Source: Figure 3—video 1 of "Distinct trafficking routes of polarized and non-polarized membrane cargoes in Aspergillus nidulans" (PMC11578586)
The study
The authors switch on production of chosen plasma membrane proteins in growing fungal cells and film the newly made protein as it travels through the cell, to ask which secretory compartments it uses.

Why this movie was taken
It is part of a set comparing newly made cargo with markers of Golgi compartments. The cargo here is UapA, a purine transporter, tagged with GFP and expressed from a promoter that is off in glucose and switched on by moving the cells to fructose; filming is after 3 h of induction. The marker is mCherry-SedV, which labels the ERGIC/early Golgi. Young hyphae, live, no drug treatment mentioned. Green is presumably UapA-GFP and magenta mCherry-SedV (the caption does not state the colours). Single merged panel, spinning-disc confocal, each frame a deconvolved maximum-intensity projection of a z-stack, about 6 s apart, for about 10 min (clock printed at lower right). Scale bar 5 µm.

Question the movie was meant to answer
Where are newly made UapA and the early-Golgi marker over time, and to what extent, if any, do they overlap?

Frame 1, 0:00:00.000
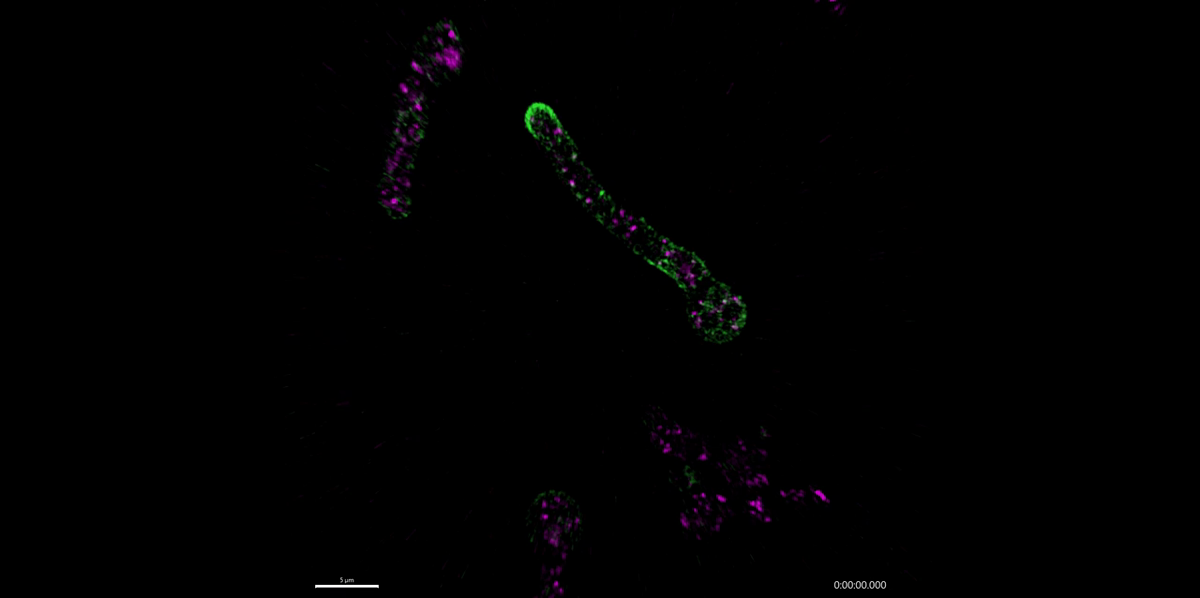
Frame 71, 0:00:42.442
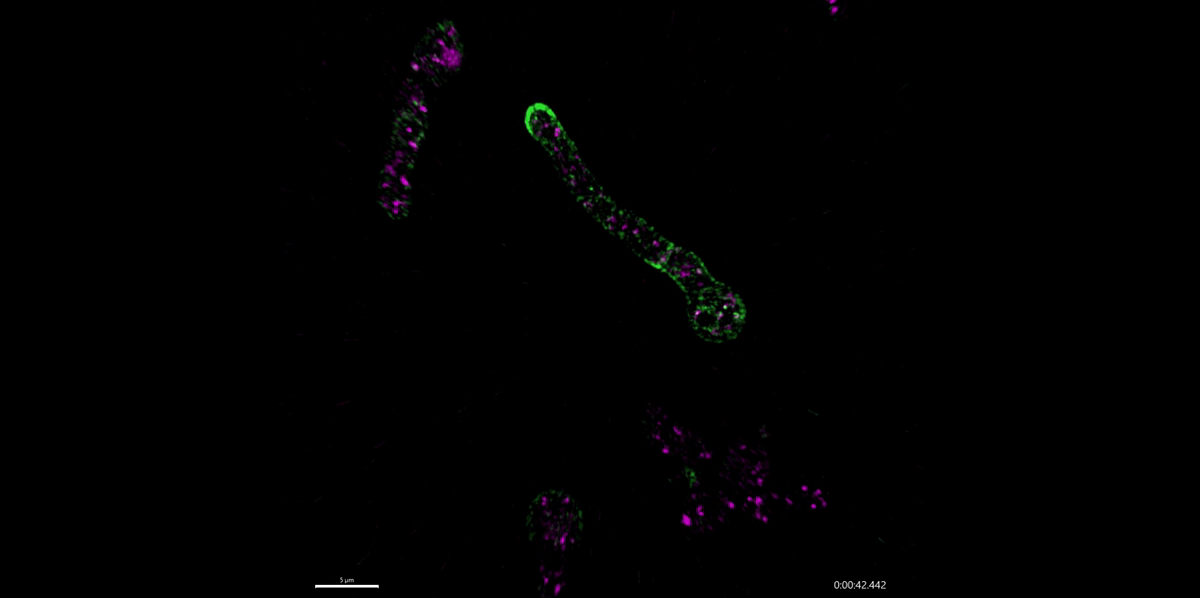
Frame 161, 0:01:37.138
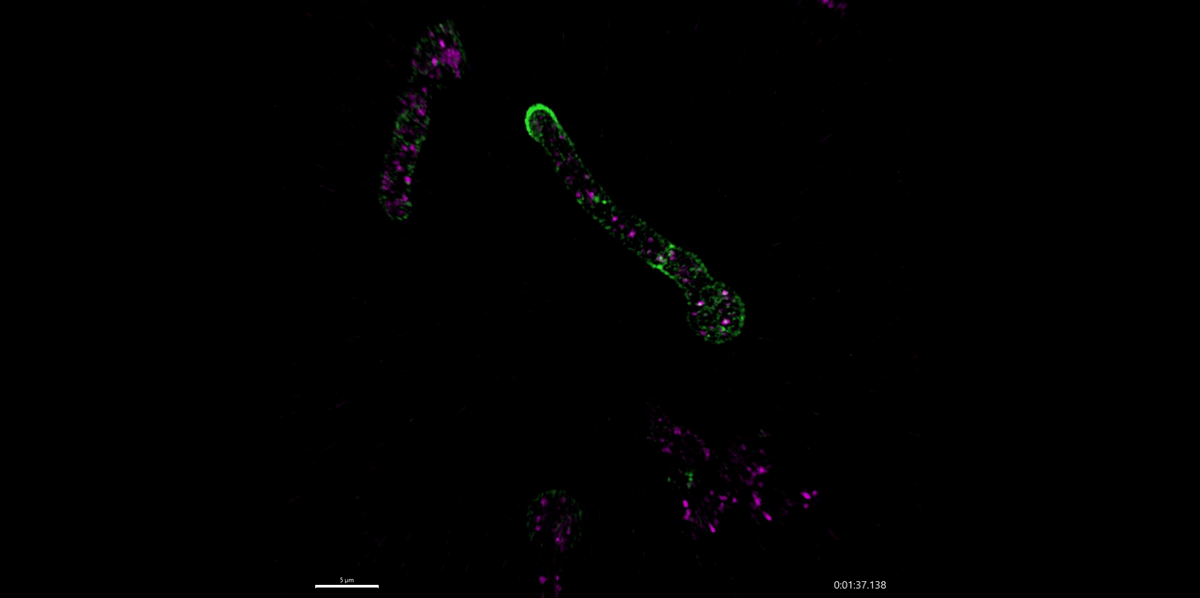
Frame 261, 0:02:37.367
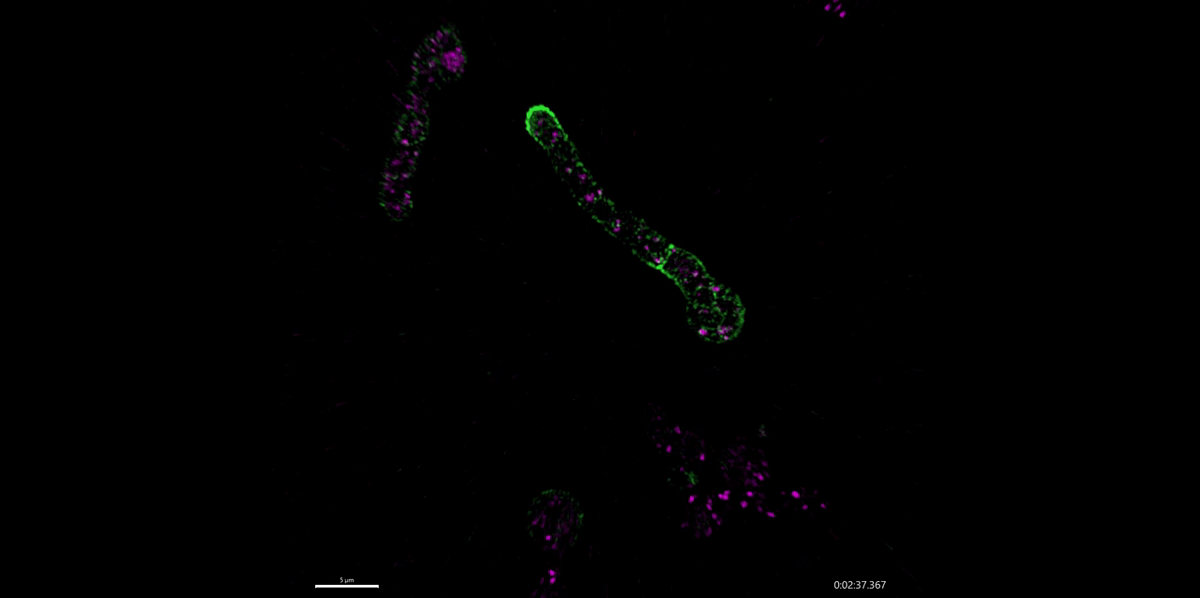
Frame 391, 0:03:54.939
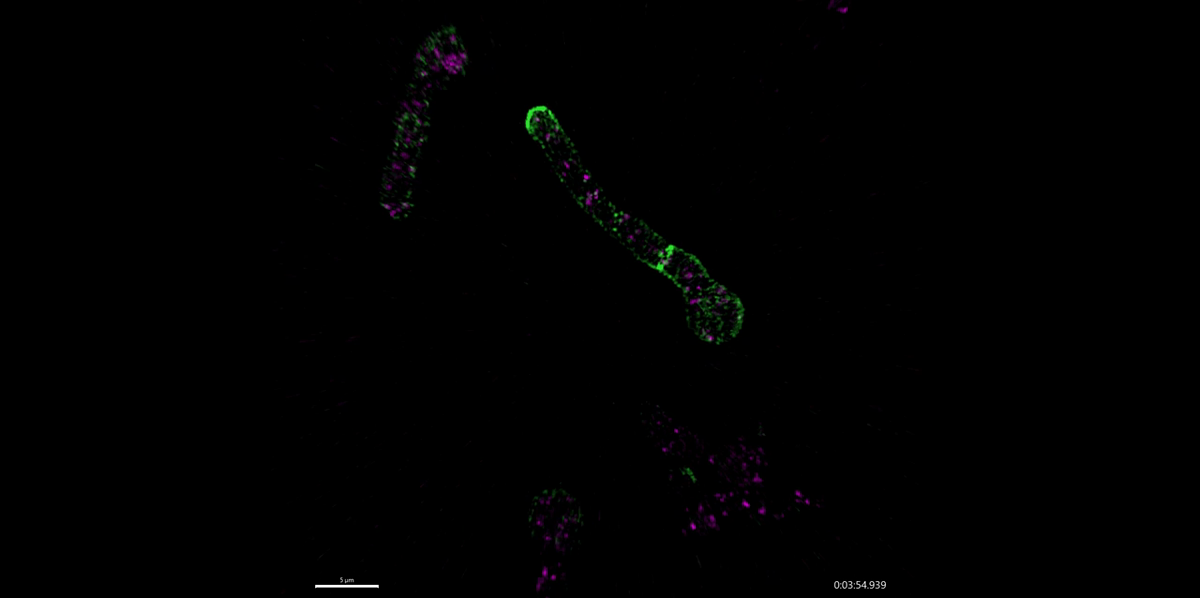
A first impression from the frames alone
UapA coincides with early-Golgi SedV about twice as often as shifted-channel chance. From the earlier measurement on displayed frames: about 28% of SedV puncta carry UapA against about 13% with channels shifted, and companion movies show no excess for UapA with a late-Golgi marker or for SynA with SedV. Seen in frames: doubly labelled spots are a recurrent minority and most UapA is separate. Inference: a real but limited association with the earliest compartment fits cargo that touches ERGIC-like membranes and then leaves without passing through later cisternae. It also fits UapA ER exit sites lying beside SedV cisternae. Other work shows transporters reaching the surface when SedV is repressed, so this association need not be a required step.

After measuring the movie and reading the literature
Newly made transporter sometimes overlaps early-Golgi spots
In one of two usable fungal cells, spots of a newly made transporter lay on early-Golgi spots more often than chance even after allowing for colour mixing in the video, but the control protein SynA did this too and the source paper already notes a low, brief overlap.

What could not be tested comes first: there are no raw stacks, no second UapA/SedV movie, no COPII marker and no view of UapA's first appearance. The claim kept is small: in 1 of 2 usable cells, newly made UapA lies on early-Golgi SedV puncta more often than chance and video compression together would give.

The file itself creates overlap. Pure green is displayed with some magenta, and chroma coding mixes neighbouring colours: green moved by about 1 µm and re-encoded still seems to coincide with SedV. Shifting decoded channels, as in the first reading, misses this. A cell with hardly any green scored 0.46 in correlation by leakage.

With green subtracted and a re-encoded null, the main germling keeps an excess: 31% of interior SedV puncta carry strong UapA, against 8% at local shifts and 18% (15-22%) in the null, in all five time blocks. Coarse correlation is 0.34 against at most 0.08, or 0.14 under harsher coding. The second cell is inconsistent: 11% inside its null of 7-12% in the strict test, above it in another, and its overlap favours dim puncta. Under the harshest coding tried, the null exceeds even the main germling; leakage in the green-poor cell makes that setting unlikely, not impossible.

The comparison with other cargo is half right. UapA with late-Golgi PHosbp shows no excess in 2 of 2 cells, though subtraction may lower those values. SynA with SedV does, about 20% against nulls of 8-10% in 2 of 2 cells. SynA with PHosbp, the positive control, gives 63-77%. SedV overlap is therefore not a UapA signature.

The overlap mostly fades within one or two frames, yet half of tracked doubly labelled puncta remain so at the next, and the slight time asymmetry does not favour UapA first. Brief contact or adjacency at ER-exit/ERGIC membranes is the best reading, but contact, passage and direction are inferred. Projection cannot separate touching from stacking.

The paper holds most of this. Figure 3A shows such an encounter from this movie; its legend mentions a few ~6 s events, not significant. The text proposes very rapid passage for both cargoes and relates low overlap to SedV repression blocking UapA in about 65% of cells, so the reader's remark that transporters do without SedV holds there for only about 35%. Related work reads similarly low SedV values for PmaA as no colocalization. What remains new is a hint, from one cell, that rare overlaps exceed accident.

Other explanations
1. Codec and colour-table mixing. Shown to create much of the apparent overlap (null 0.183 of the observed 0.308), and enough for the neighbour in that test. At CRF 18-20 it does not reach the main germling's value; at CRF 28 it exceeds it. The cell 7 leak argues against so harsh an encoding but does not exclude it. About 25% likely to explain everything.
2. Projection of crowded puncta. Equal-depth local shifts (0.080) and half-movie shift (0.075) give too little, but neither carries the codec mixing. About 10% as sole cause.
3. Stationary overlap with the UapA-bearing ER network. Correlation of 0.09-0.15 persists at ±24 s, so part of the signal is slow. About 5% as sole cause, likely a contributor.
4. Optical bleed-through. mCherry into green is excluded by green-poor cells (median G/M 0.00-0.04); GFP into red is handled only by linear subtraction. Under 5%.
5. Stressed cell. The apex fades and a white body forms in the spore late in the movie. Checks use only the first 8 min and all five blocks are positive; a check uses the whole movie. Earlier photodamage is not excluded.

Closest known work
Nearest: PMC11578586 (source, opened): same movie, same brief overlap, same idea of early-Golgi passage, called not significant. Left as new: only a shift- and codec-controlled hint, in 1 of 2 cells, that the overlap exceeds chance, and that SynA's does too.
PMC9021693 (passages opened): Golgi-bypassing PmaA-GFP with SedV PCC 0.11±0.08, PHosbp 0.13±0.04, RabE 0.12±0.05, read as no colocalization; other cargo, no object test in the passages read.
PMC7432044 (passages opened): review stating transporter traffic does not depend on SedV, unlike the 65% block in the source paper.
PMC10275640 (passages opened): A. nidulans Uso1 overlaps Sed5 (PCC 0.44) and ERES little; same compartment, no transporter cargo.
PMC7332984 (EMBO Rep 2020, cited for these strains): not available, so earlier UapA/SedV data are unchecked.

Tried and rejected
Plain correlation and first spot test on displayed channels: inflated, as a green-poor cell scored 0.46. Pearson of displayed colours: unfit because of scaling. CRF 26-28 nulls: judged too harsh from the cell 7 leak, but they come out against the finding and the true setting is unknown. UapA-before-SedV order: not found; slight opposite sign. Codec script in a check returned nothing and was rerun smaller. A third SynA/SedV cell was measured without the codec null and is not counted.

